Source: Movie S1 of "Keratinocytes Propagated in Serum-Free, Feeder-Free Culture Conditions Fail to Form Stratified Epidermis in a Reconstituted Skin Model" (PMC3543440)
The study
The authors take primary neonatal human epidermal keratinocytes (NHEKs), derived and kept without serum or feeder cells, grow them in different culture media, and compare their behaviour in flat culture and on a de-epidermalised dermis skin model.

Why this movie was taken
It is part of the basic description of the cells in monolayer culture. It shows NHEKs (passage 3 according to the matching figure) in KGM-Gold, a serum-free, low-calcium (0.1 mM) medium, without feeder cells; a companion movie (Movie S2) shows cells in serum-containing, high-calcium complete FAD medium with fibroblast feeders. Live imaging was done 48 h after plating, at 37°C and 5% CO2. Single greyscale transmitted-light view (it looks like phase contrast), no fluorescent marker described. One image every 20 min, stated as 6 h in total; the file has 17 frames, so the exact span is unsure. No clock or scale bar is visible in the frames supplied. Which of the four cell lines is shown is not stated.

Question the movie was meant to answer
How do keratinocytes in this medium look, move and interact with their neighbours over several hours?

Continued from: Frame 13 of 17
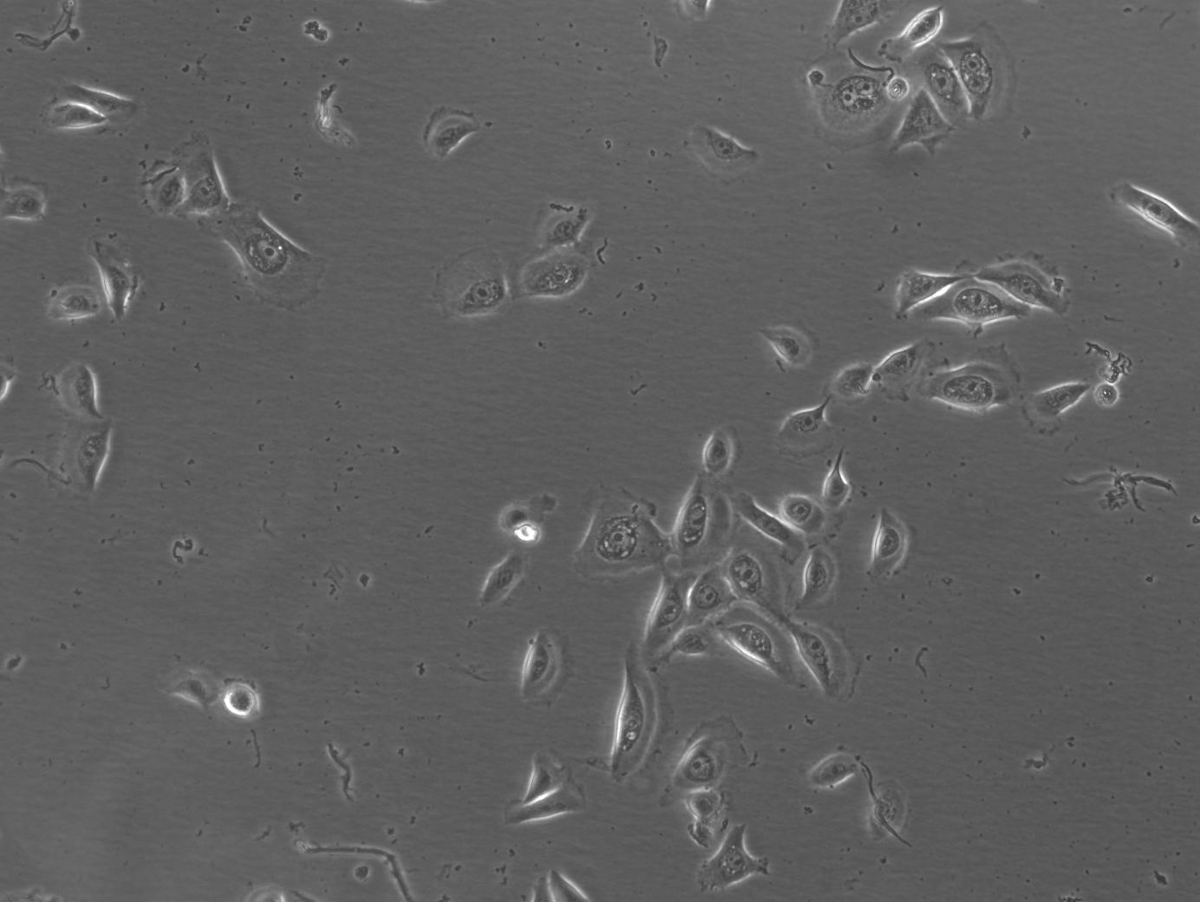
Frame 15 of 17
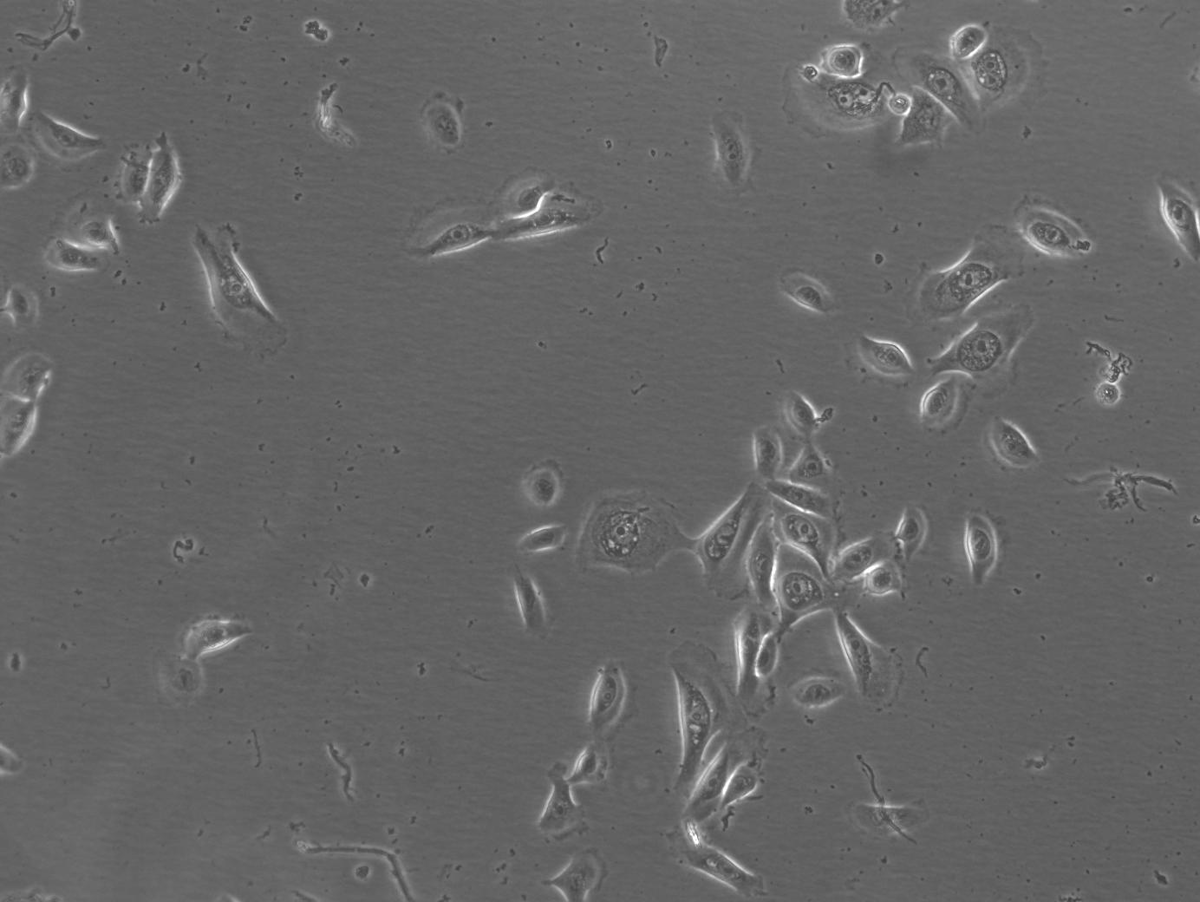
The rounded keratinocyte left of the colony most likely did divide: the compact bright body and its flatter companion have become two separate spread cells, which argues against blebbing. The daughters flattened unevenly, one staying round for at least another image, and parted once both had spread, as the earlier sisters did. The newly rounded lower-left cell instead respread as one elongated cell, so it had only retracted.

The upper-left trio's bridge has now parted, leaving its largest cell as a free, drawn-out body, while its two small partners remain side by side. The right-hand group has also scattered: the two large former partners came together, then drew apart with smooth, concave flanks, and most small neighbours left.

The colony meanwhile gains cells. Two chain members, briefly relinked by the thin tail, have moved to its upper end, and a broad lower cell has pushed into the core. The lower cell whose tip had just touched the colony let go again, still polarised. At the colony's left flank a different broad cell, spread on all sides, stays in place while its neighbour moves off by nearly a nuclear diameter, drawing their contact out into a narrow tether that probably resists the pull.

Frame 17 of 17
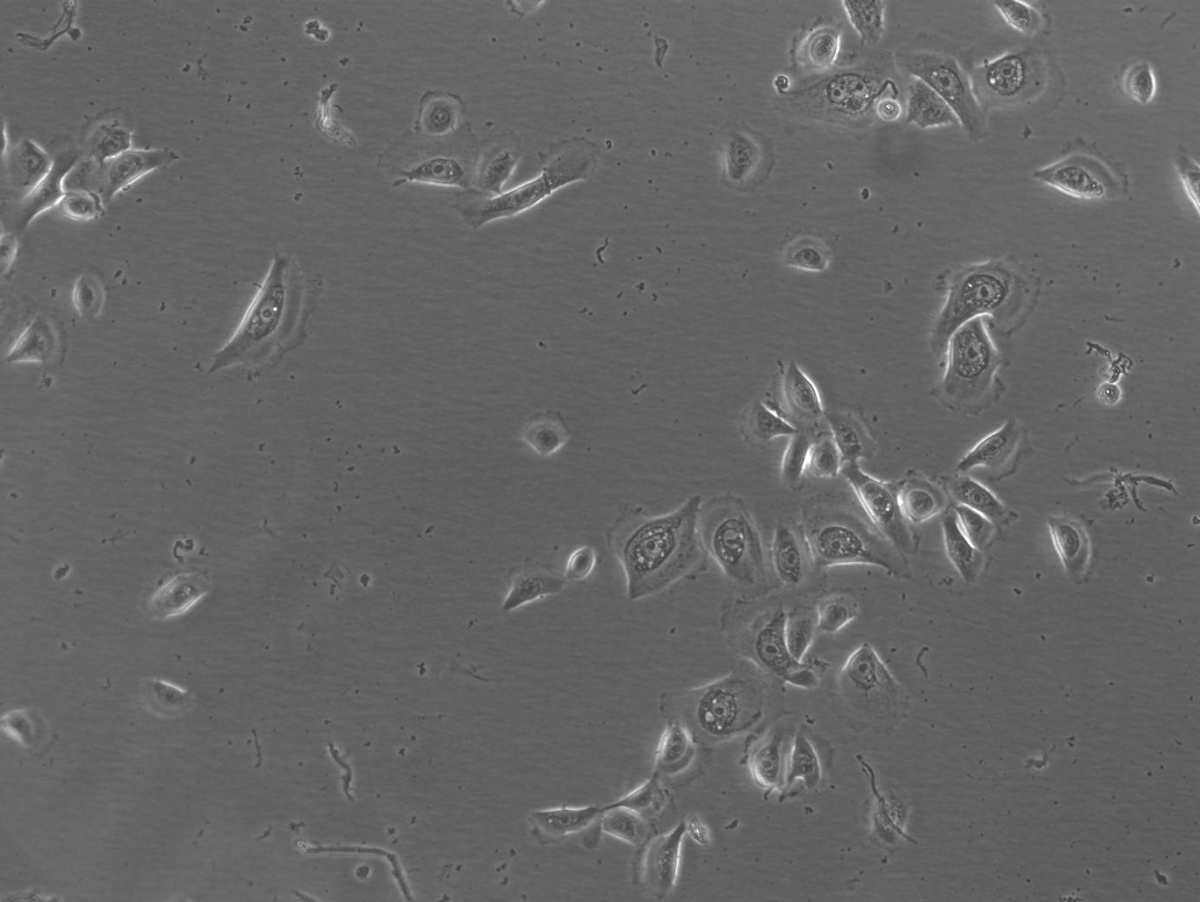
The keratinocytes end as they began, exchanging partners: the colony splits internally even as it recruits cells. Its tight core opens into a row of broad cells, and the lower cells lose their thin link to it. One cell, probably from the upper core, rounds brightly and then respreads as an elongated bridge between the upper cluster and right flank, so it did not divide. Two small cells from the scattered right-hand group join that flank.

The broad tethered cell lost its tether, polarised toward the colony with a bright rear, then advanced and respread against the same neighbour, which had stopped receding, so the tethered cell's own crawling closed the gap. The two large former partners are pressed together again, while the lower-left pair stretched to a narrow bridge and parted.

Across the movie, I saw two probable divisions but no stable sheet. This fits weak cadherin adhesion at low calcium, although this movie alone cannot separate calcium from sparse density or other medium constituents.

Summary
These keratinocytes behave as individually motile cells whose contacts rarely last. Each pushes out a lamella, probably through actin assembly, while a smooth, bright rear probably contracts and sometimes holds on until it snaps free or leaves residue. At the start, singles and pairs surround a loose colony. By about 20–40 minutes, small cells had travelled body widths and exchanged partners, and one rounded cell had divided; its daughters had spread by 80 minutes, still joined by a fine thread, and had separated by 120 minutes. Around 160 minutes, a group tore at a narrow bridge and the colony opened. Near 200 minutes, a stretched cell apparently recoiled and rounded, then respread by 240 minutes. Another probable division resolved by 280 minutes, again with separating sisters. The colony gained cells between 240 and 280 minutes but split internally by the end, near 320 minutes. Broad cells kept neighbours longer than small ones, yet no stable sheet formed. Times assume 20-minute intervals.

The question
In this medium, the keratinocytes are mostly small, polarised and individually migratory, with a minority of broad, granular cells. They meet often, lie side by side, pull on one another and separate, so cohesion is real but reversible. The movie answers how they look, move and interact clearly at this density: frames 1–3 show partner exchange, frame 9 tight boundaries persisting beside torn groups, and frames 13–17 recruitment alongside splitting. In the companion movie, with serum, high calcium and feeders, keratinocytes instead stay packed edge to edge in cohesive colonies. Why is answered only partly. Primary human keratinocytes at 0.1 mM calcium are known to keep desmogleins around the nucleus, moving them to cell borders when calcium is raised (PMC6259015), but junction proteins were not seen here, and sparse density, other medium constituents or absent feeders could contribute. Twenty-minute sampling also misses brief contacts.

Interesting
1. Rounding often ended without division; several cells respread singly. This could reflect sudden rear detachment and recoil. I am fairly sure for cells followed through respreading, less sure of the cause. Minute-scale imaging with histone and myosin reporters, with and without blebbistatin, would test it.

2. The colony's population shifted toward the side where the large pair lay, relative to fixed debris (frames 1, 9 and 17): cell cover fell from about 23% to 7% on its original upper ground and rose from about 12% to 30% beside it. This might be biased migration, or chance recruitment on one side and loss on the other. I am confident of the shift, not of any guidance. Tracking every cell in replicate fields, with medium exchanged to disrupt soluble gradients, would help.

3. Some cells carry debris. A dark clump near the right edge lay fixed until a small cell's lamella reached it around frame 12, then travelled with that cell by frame 15. A filament also moves with the large, apparently binucleate cell, which crawled up to a round body and then kept it alongside. This could be surface adhesion or early uptake, since keratinocytes are known to take up melanosomes by phagocytosis (PMC4302659). I am fairly sure of transport, unsure of uptake. Fluorescent beads, membrane labelling and confocal sections would distinguish them.

